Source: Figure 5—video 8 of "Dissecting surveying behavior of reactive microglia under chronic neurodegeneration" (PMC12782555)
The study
The authors infect mice with prions, which cause a fatal neurodegenerative disease with chronic brain inflammation. They cut acute brain slices at different disease stages and film them to see how microglia behave around neurons.

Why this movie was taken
Most of the paper uses the SSLOW prion strain; this slice is from a mouse infected with a second mouse-adapted strain, 22L, at the early clinical stage. In Cx3cr1/EGFP mice, EGFP (green) replaces part of Cx3cr1 and marks myeloid cells: microglia and any infiltrating blood-derived cells. Hoechst (blue) stains nuclei; the caption calls them neuronal, but the dye is not specific to neurons. Single panel; the study's slices were mainly cerebral cortex, imaged as z-stacks with a 10X objective. The caption gives one frame every 5 min over 3 h; no clock is printed, and the file has more distinct frames (about 71) than that would give, so the exact timing is unsure. Scale bar 20 µm.

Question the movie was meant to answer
With this other prion strain, what do the green cells' bodies and processes do over time, and how are they positioned relative to the blue nuclei?

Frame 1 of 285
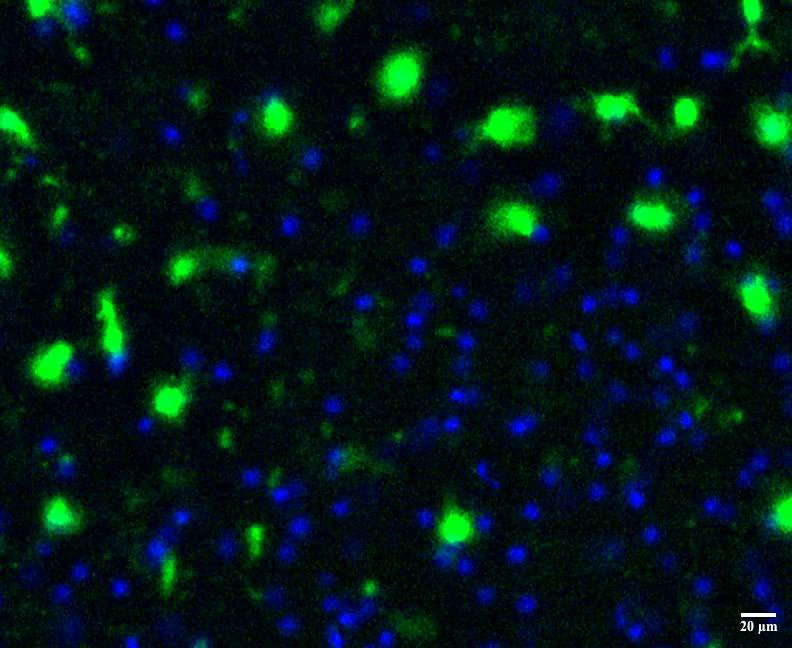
Microglia are the brain's resident macrophages. In healthy cortex, each keeps a small soma nearly still and surveys its own territory with fine, branching processes, guided partly by purinergic signals through P2Y12 and partly by neuronal fractalkine acting on CX3CR1. Chronic prion disease leaves misfolded PrP and stressed neurons throughout the tissue, and microglia shift to a reactive state. This slice tests whether reactive cells in 22L disease still hold their posts or move their whole bodies among neurons. Losing one Cx3cr1 copy to the reporter could slightly alter that behaviour.

At the start the myeloid cells already look reactive: many EGFP-bright bodies are swollen and rounded, roughly 20–30 µm across including out-of-focus blur, with few visible processes. A few keep short, tapering or forked arms, and one on the left is drawn out lengthwise with a nucleus at its tip. Fine branches may be missed at 10X, so their absence is not proven. Several bodies abut or overlap Hoechst-stained nuclei, but such a nucleus could be the microglia's own, a neuron's or another glial cell's. The cells are sparse where nuclei are densest. Slicing injury may also contribute to the rounding, and one frame cannot show whether any cell is moving.

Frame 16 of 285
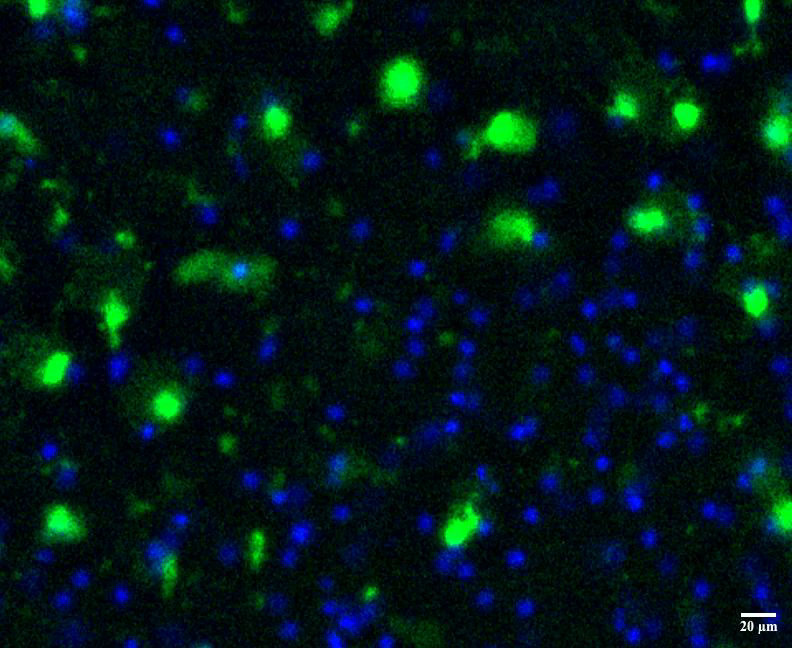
The reactive microglia are reshaping and, in one case, shifting a whole cell body, while most somata and nearly all Hoechst-stained nuclei stay put. The elongated cell on the left pulls its EGFP-bright bulk roughly 15 µm away from the nucleus at its tip. That nucleus stays behind, so it was probably a neighbour's rather than the microglia's own, and the cell's tapering rear still reaches toward it. Nearby, a two-lobed cell evens out its cytoplasm around a stationary nucleus. The lower-centre cell pushes a blunt protrusion away from the nuclei clustered beneath it, and an upper-right cell loses its tapering arms and bright bulk.

Broad, dim EGFP skirts now surround several cores. They are probably thin, actin-driven lamellae sampling surrounding tissue, though cytoplasm shifting in depth could look similar. This suggests surveillance through broad, mobile sheets as well as fine branches. Changes differ between neighbours, so slice drift alone cannot explain them.

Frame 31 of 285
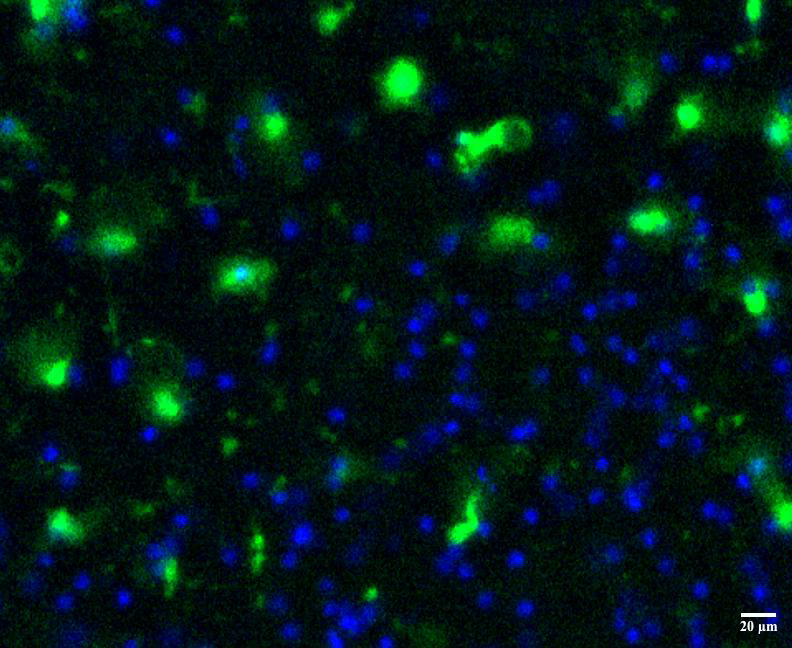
One reactive microglia on the left has now moved its whole cell body. Its EGFP-bright bulk travels about 44 µm into the area its broad skirt covered earlier, trailing a thin process back toward the nucleus it had been touching. A leading sheet and trailing tail suggest actin-driven migration with rear contraction, with the tail still stretched to the old contact. At 5 min per image the body covers this in 10 min, about 4 µm per minute. That is faster than the 2.4 µm per minute reported for microglial process tips surveying in control hippocampal slices (PMC4634193).

Its two-lobed neighbour withdraws one lobe and gathers around the stationary nucleus, which could be its own or a neighbour's that it covers. An upper-middle cell shifts cytoplasm toward an adjacent nucleus, leaving a rim around a dark centre roughly 15 µm wide. That could be a large vacuole, a phagocytic cup or a sheet around an unlabelled object; no Hoechst-stained nucleus sits inside. Most other somata hold position, so motility differs from cell to cell.

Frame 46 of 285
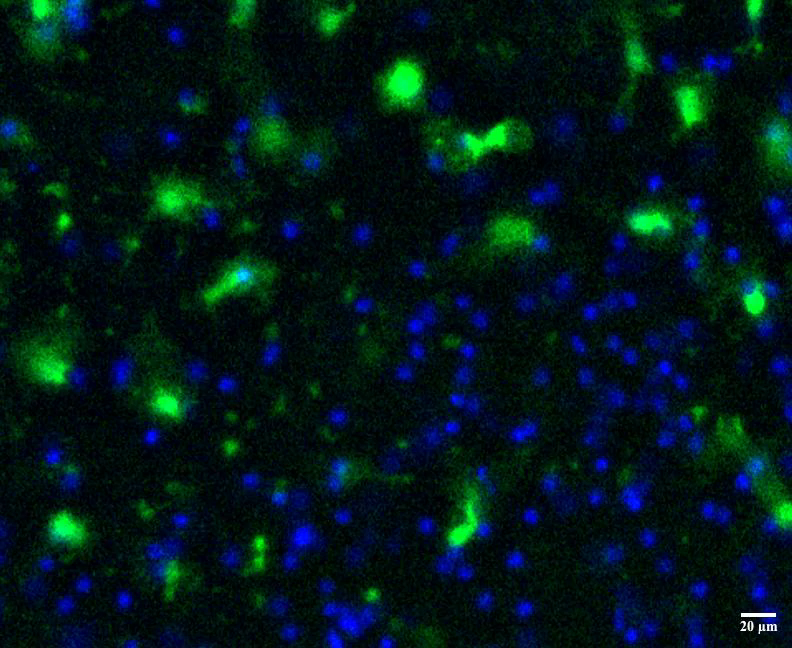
The migrating microglia on the left keeps going, covering roughly another 40 µm and turning toward a new nucleus. Its thin sheet first reaches the EGFP-positive strands beside that nucleus, and the cell bulk then fills in and stops next to it. The tail to its earlier contact is gone, leaving only a small fragment along the route. This sequence fits actin-driven spreading at the front and myosin-driven retraction behind. A faint nucleus stays where the body had been and none visibly travels with it, so the migrant's own nucleus is probably dim or out of focus.

Other cells reshape differently. The formerly two-lobed neighbour keeps covering the same stationary nucleus while extending a thick arm about 25 µm. An upper-right cell becomes bipolar, its bulk shifting away from a nucleus it still touches through a thin process. The upper-middle cell spreads a dim sheet over neighbouring nuclei as its dark-centred rim becomes indistinct, weakening the case for a stable vacuole. Nothing shows engulfment, and the guiding cue is unknown.

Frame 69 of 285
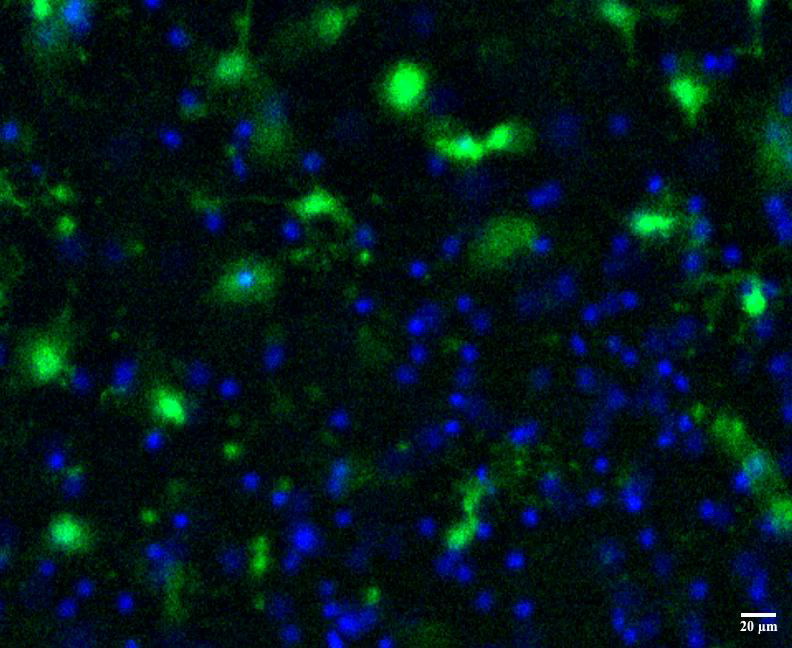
The migrating reactive microglia sets off again, so its stop beside a nucleus was only a pause. Its body advances about 80 µm past several stationary nuclei, over half of that early in the interval. As it slows, its broad front breaks into curved, patchy arms reaching another nucleus, while a thin tail stretches back to EGFP-positive material beside the nucleus it left. This suggests repeated contact and departure, with actin-driven extension and rear contraction. No nucleus is visibly engulfed, and the guiding cue remains unknown.

Whole-body movement is not unique to this cell: an upper-left microglia advances about 30 µm behind a dim leading sheet, trailing a fine process. The bipolar upper-right cell moves a similar distance away from its contacted nucleus as its process withdraws. The upper-middle cell that had the dark-centred rim draws its brightest bulk about 17 µm sideways, out of that rounded lobe and over the stationary nucleus beside it, so a short move can end in broad soma contact. Meanwhile, the formerly two-lobed cell retracts its thick arm and rounds up around the nucleus it covers. Most other somata stay put, although one at the right grows fine branches.

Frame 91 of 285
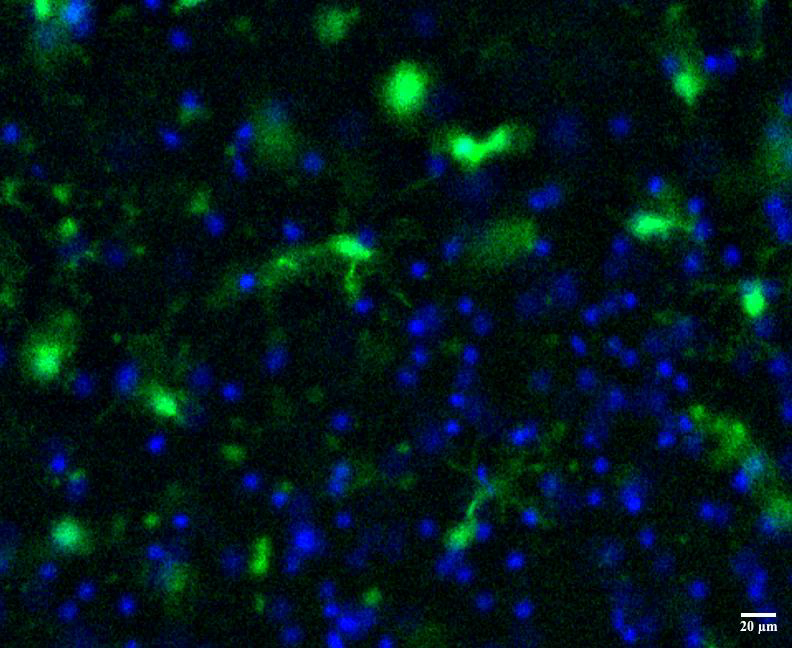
The migrating reactive microglia slows but keeps relocating, its body advancing about 30 µm to settle against a nucleus its arms had already reached. Its rear tail withdraws, its patchy arms resolve into one main branch touching a second nucleus, and a thin process briefly points toward the bright paired cells. Contact appears to come first and the soma follows, probably as actin-rich arms are stabilised or withdrawn.

The formerly two-lobed neighbour loses its rounded halo and streams roughly 50 µm toward the migrant, leaving the nucleus in place. The two cells' signals now meet, but fusion cannot be inferred and a shared cue is only a guess.

The upper-left microglia turns back, but on a new heading rather than along its former trailing process. Its soma elongates, moves off diagonally with a process stretched out behind it, and is partly out of the field by the end, so its polarity can be rebuilt within minutes. The upper-middle cell keeps its bulk over the nucleus it reached. The lower-centre cell slims its neck and grows fine branches while its soma stays put, showing that reactive cells can still ramify.

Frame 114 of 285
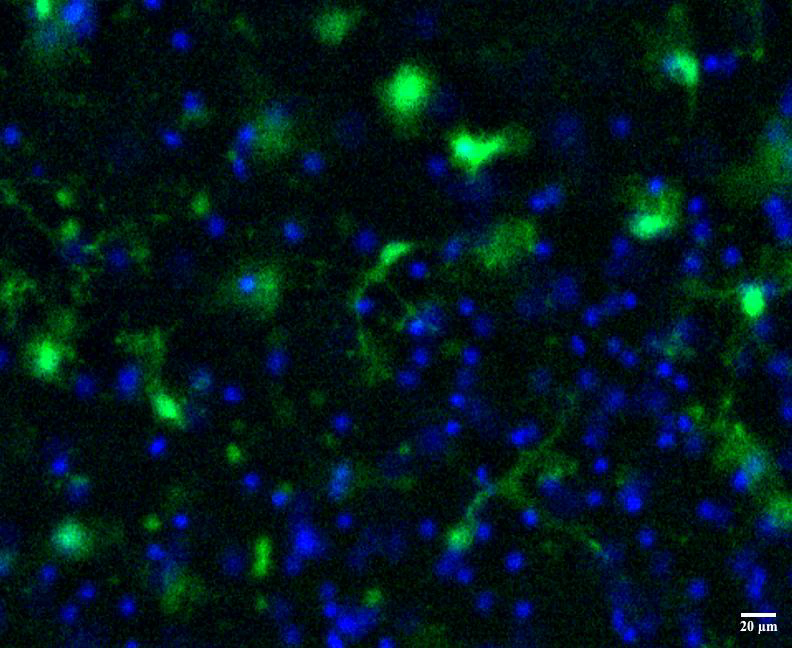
The migrating reactive microglia moves on again: its body travels about 25 µm past the nucleus it had settled against and approaches another. It keeps a long process curving around a second nucleus and extends a finer one to a third, so one cell samples several neighbours while relocating.

The formerly two-lobed neighbour withdraws its stream and gathers around the stationary nucleus again. It then sends a tapering arm the opposite way, toward the lower-left microglia, and retracts that too, so both were reversible extensions rather than departures. The two cells separate, which argues against fusion.

The lower-centre cell lengthens its thin branch to roughly 100 µm from an anchored soma, probably by actin-driven growth supported by microtubules. Two upper-right cells instead shift cytoplasm around adjacent nuclei. The one near the top edge advances about 10 µm, leaving a thin tail, and spreads over a nucleus that stood there uncovered before it arrived. That nucleus is therefore probably a neighbour's; engulfment is not shown.

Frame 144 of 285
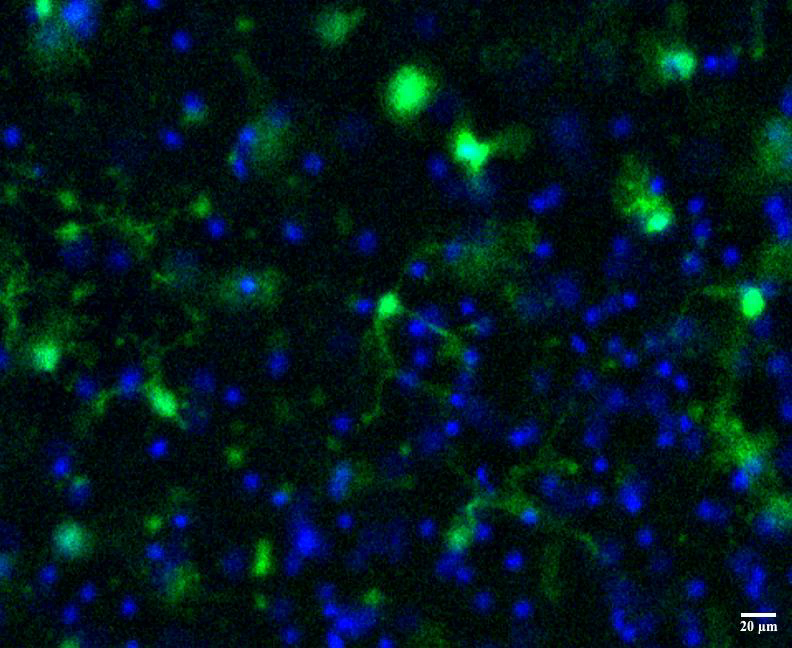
The migrating reactive microglia doubles back and changes how it surveys. Its soma moves about 30 µm along the process that curved around a neighbouring nucleus, mostly early in the interval. It then nearly stops beside that nucleus and becomes compact and multipolar. One arm reaches about 65 µm away, another branches among several nuclei, and a thin process runs back toward the dim cell near its former position. An existing arm therefore served as its track, probably through actin-based adhesion and myosin-driven pulling of the soma. Migration and ramified surveillance look like interchangeable states of one cell.

Anchored cells also redirect their processes. The lower-left microglia replaces its broad veil with finer arms, one passing beside a nucleus. The lower-centre cell keeps its roughly 100 µm branch: its tip swells into a bright tuft beside a distant nucleus, then thins again while the shaft stays in place, as expected of a long-range contact being remodelled at its end. The upper-right cell withdraws its tail and rounds up over the neighbouring nucleus it had reached. No engulfment is visible.

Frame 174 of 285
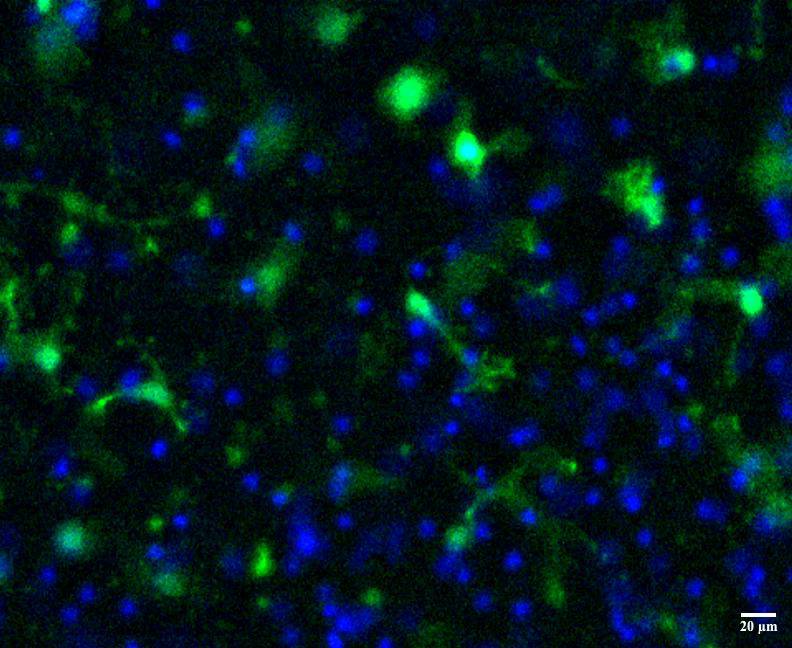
The migrating reactive microglia gives up multipolar surveying and polarises along one arm. Its soma barely moves at first while it keeps three arms. Late in the interval the roughly 65 µm arm thins and disappears, the arm curving past another nucleus withdraws, and the soma slides about 20 µm along the remaining branched arm. That arm's tip is now a broad, ragged front among several nuclei. One arm probably wins by stabilising its adhesions and actin, while myosin-driven contraction clears its rivals and pulls the body forward. Again the route follows an arm already in place.

The lower-left microglia contracts into a compact, bright body midway, then re-extends two thick arms arching beside a nucleus, so rounding can be a brief step in reorientation. The lower-centre cell's long branch dims toward its tip, probably withdrawing, though a focal shift could contribute. The formerly two-lobed cell shifts its dim cytoplasm toward a second nucleus, leaving the one it had covered at its edge. An upper-left cell's patchy processes align into a long strand. Most Hoechst-stained nuclei stay put, and no engulfment is visible.

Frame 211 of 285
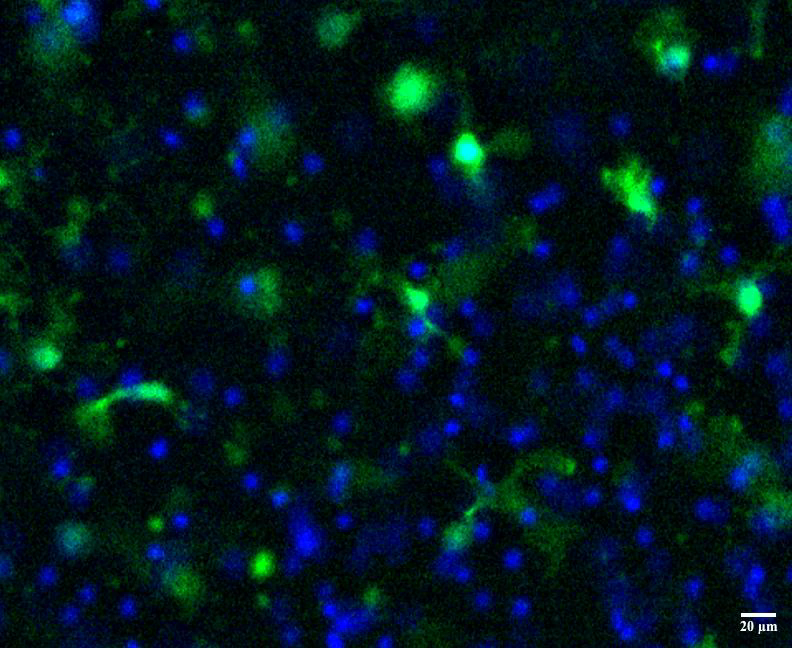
The migrating reactive microglia tests its chosen direction and then backs out. Its soma edges about 10 µm along the branched arm, then slides back as the ragged front thins and the arm shortens, and short branches sprout from the opposite side. The front probably lost adhesion while actin growth restarted at the rear; the cue is unknown.

The lower-left microglia makes a similar shuttle. Its bulk shifts about 15 µm toward a neighbouring nucleus and returns as that arm withdraws, while the opposite arm thickens and ends in a broad sheet. Contact there looks temporary, with no engulfment visible.

The formerly two-lobed cell draws its cytoplasm back around the nucleus it had half uncovered, so it returns repeatedly to the same contact. The upper-left strand breaks into patches and fades, by retraction or a focal shift. Most other somata stay anchored, although the far-right cell replaces a sideways process with a blunter one.

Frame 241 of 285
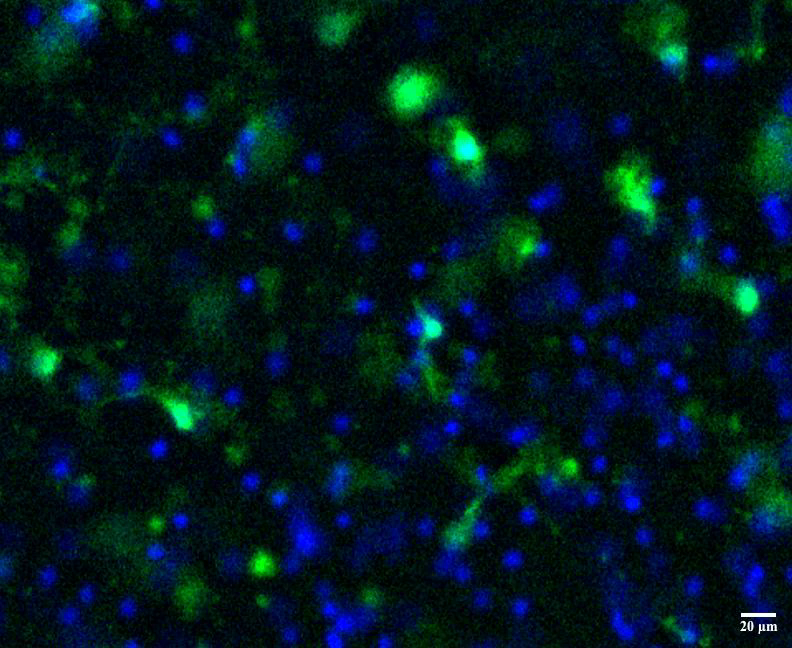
The migrating reactive microglia resumes travel, again using an existing arm as its track. Its body first streams along the process on the far side of a neighbouring nucleus, stretching out with a long tail, then contracts into a compact soma about 20 µm on, against that nucleus. Much of the bright Hoechst signal over the soma comes from stationary nuclei beside and beneath it; a fainter part has moved with the body and may be its own nucleus. The tail shortens while a new arm reaches among nuclei ahead, consistent with front adhesion followed by myosin-driven rear contraction.

The lower-left microglia also turns a shuttle into a move: it probes forward, wavers, then shifts its bulk about 25 µm, abandoning its broad sheet and trailing a thin process past the nucleus.

The formerly two-lobed cell's dim bulk moves about 20 µm off the nucleus it kept covering, leaving it nearly bare. That nucleus was therefore probably a neighbour's, contacted repeatedly. The lower-centre cell trades its veil for one thick arm while its soma stays anchored. No engulfment is visible.

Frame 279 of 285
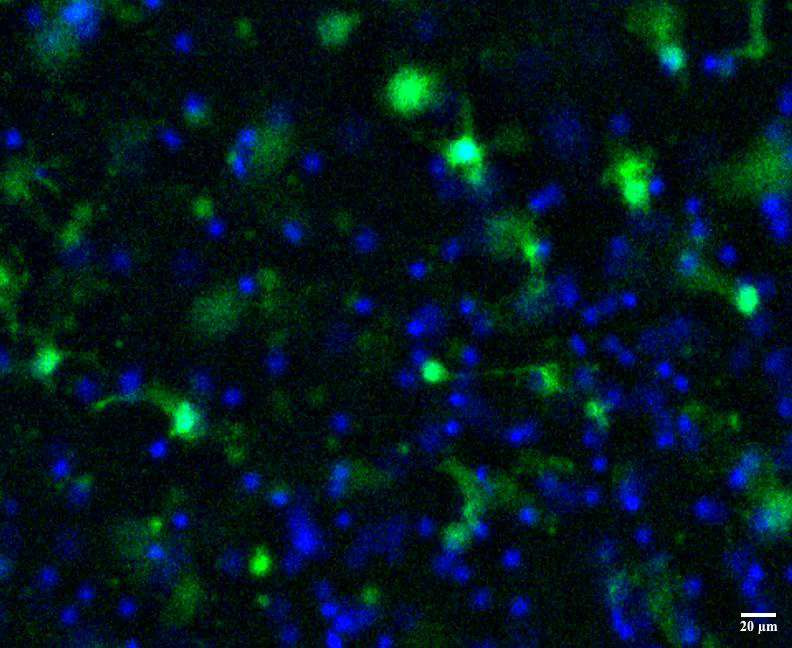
The migrating reactive microglia moves again by sending an arm ahead first. Its soma barely moves while a side arm grows among several nuclei, then stretches and slides about 25 µm, before rounding up in the second half. The broad arm narrows to a fine tether, leaving patchy EGFP-bright endings about 65 and 95 µm away beside stationary nuclei. Actin growth probably built this reach and myosin contraction gathered the soma, although the farther patch could belong to another cell. The brightest Hoechst stays behind with the stationary nuclei, while a fainter signal goes the whole way with the soma, as its own nucleus would.

The formerly two-lobed cell's dim bulk stretches roughly 40 µm toward the lower-left microglia, then gathers again near the nucleus it had left, another excursion that reverses. Anchored cells redirect their contacts too. The lower-centre cell replaces one thick arm with another on the opposite side, passing through a forked stage. A cell above the migrant links to a patch beside a nucleus about 30 µm away, while the lower-left cell briefly extends and loses a new arm. Nuclei mostly hold position, and no engulfment is visible.

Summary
Microglia survey brain tissue by extending and withdrawing actin-driven processes around a soma that usually stays anchored. In this 22L-infected slice, most EGFP-positive cells kept their posts but reshaped continually, and a minority relocated. The file holds 38 distinct images, each repeated for 7–8 frames, which at 5 min per image span 185 min.

- 0–30 min (frames 1–46): Rounded cells spread broad, dim sheets. One left-hand cell left a nucleus and moved about 95 µm.
- 30–60 min (frames 46–91): It advanced about 115 µm more, passing and pausing beside nuclei. Two other cells shifted about 30 µm, and the upper-middle cell moved its bulk onto a nucleus.
- 60–115 min (frames 91–174): The migrant became multipolar, doubled back and repolarised. Anchored cells grew and lost arms up to about 100 µm long.
- 115–185 min (frames 174–279): It reversed, resumed and rounded up with a fine tether. The lower-left cell shifted about 25 µm.

The migrant ended roughly 180 µm from its start, after a path of about 350 µm, with its fastest step about 8 µm per minute. Adhesion at the front and myosin-driven rear contraction probably moved it.

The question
Largely answered for behaviour. With 22L, most green somata stay within about a cell diameter of their starting place while their processes extend, retract and switch direction. A few bodies translocate, one of them far and intermittently (frames 1, 46, 114, 174 and 279). Many somata and process endings lie beside or over Hoechst-stained nuclei. The migrant's contacts are mostly temporary. Two cells instead move onto nuclei that were already there and stay over them to the end: the upper-middle cell from about frame 69 (roughly 140 min) and the one near the upper-right edge from about frame 114 (roughly 110 min). Such overlap could be partial envelopment, which is known in fixed 22L-infected brains (PMC11601909), but this view cannot separate wrapping from lying above or below. Nuclei hold position, and no engulfment is visible.

In the study's non-infected slice, most somata moved only 2–5 µm net in the same time and cells were branched from the start. The mobility and rounding here are therefore not explained by slicing alone, although one slice of each is a thin comparison. The study's SSLOW slices also show cells whose soma follows an arm, so the behaviour is not unique to 22L. The movie cannot show that the contacted nuclei are neuronal.

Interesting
1. Arms pioneer the soma's route. The migrant's body repeatedly followed an arm already in place (frames 114–174 and 211–279). Arms may test adhesion or a cue before the body commits. I am fairly sure of the sequence, but not of the mechanism. Tests: faster, higher-magnification imaging with an F-actin reporter and myosin II inhibition, plus P2Y12 blockade to probe the cue.

2. Rounded and branched forms interconvert. Several initially rounded cells later grew arms, and some rounded up again (lower-centre and lower-left cells, frames 1–279). Rounding may be a transient state, and time since slicing may contribute, since it alters microglia in acute slices (PMC11604457). I am confident of the change, though focus affects which branches are seen. Tests: more uninfected slices matched for recovery time, and in vivo two-photon imaging.

3. Motility is uneven. One cell travelled far while the brightest rounded upper-middle cell stayed in place. They may differ in state or origin. Earlier work attributes the myeloid expansion in prion disease mainly to resident cells (PMC11601909), which favours state, but the cause is a guess. Tests: staining tracked cells for TMEM119, P2Y12 and CD68, and microglial fate mapping.

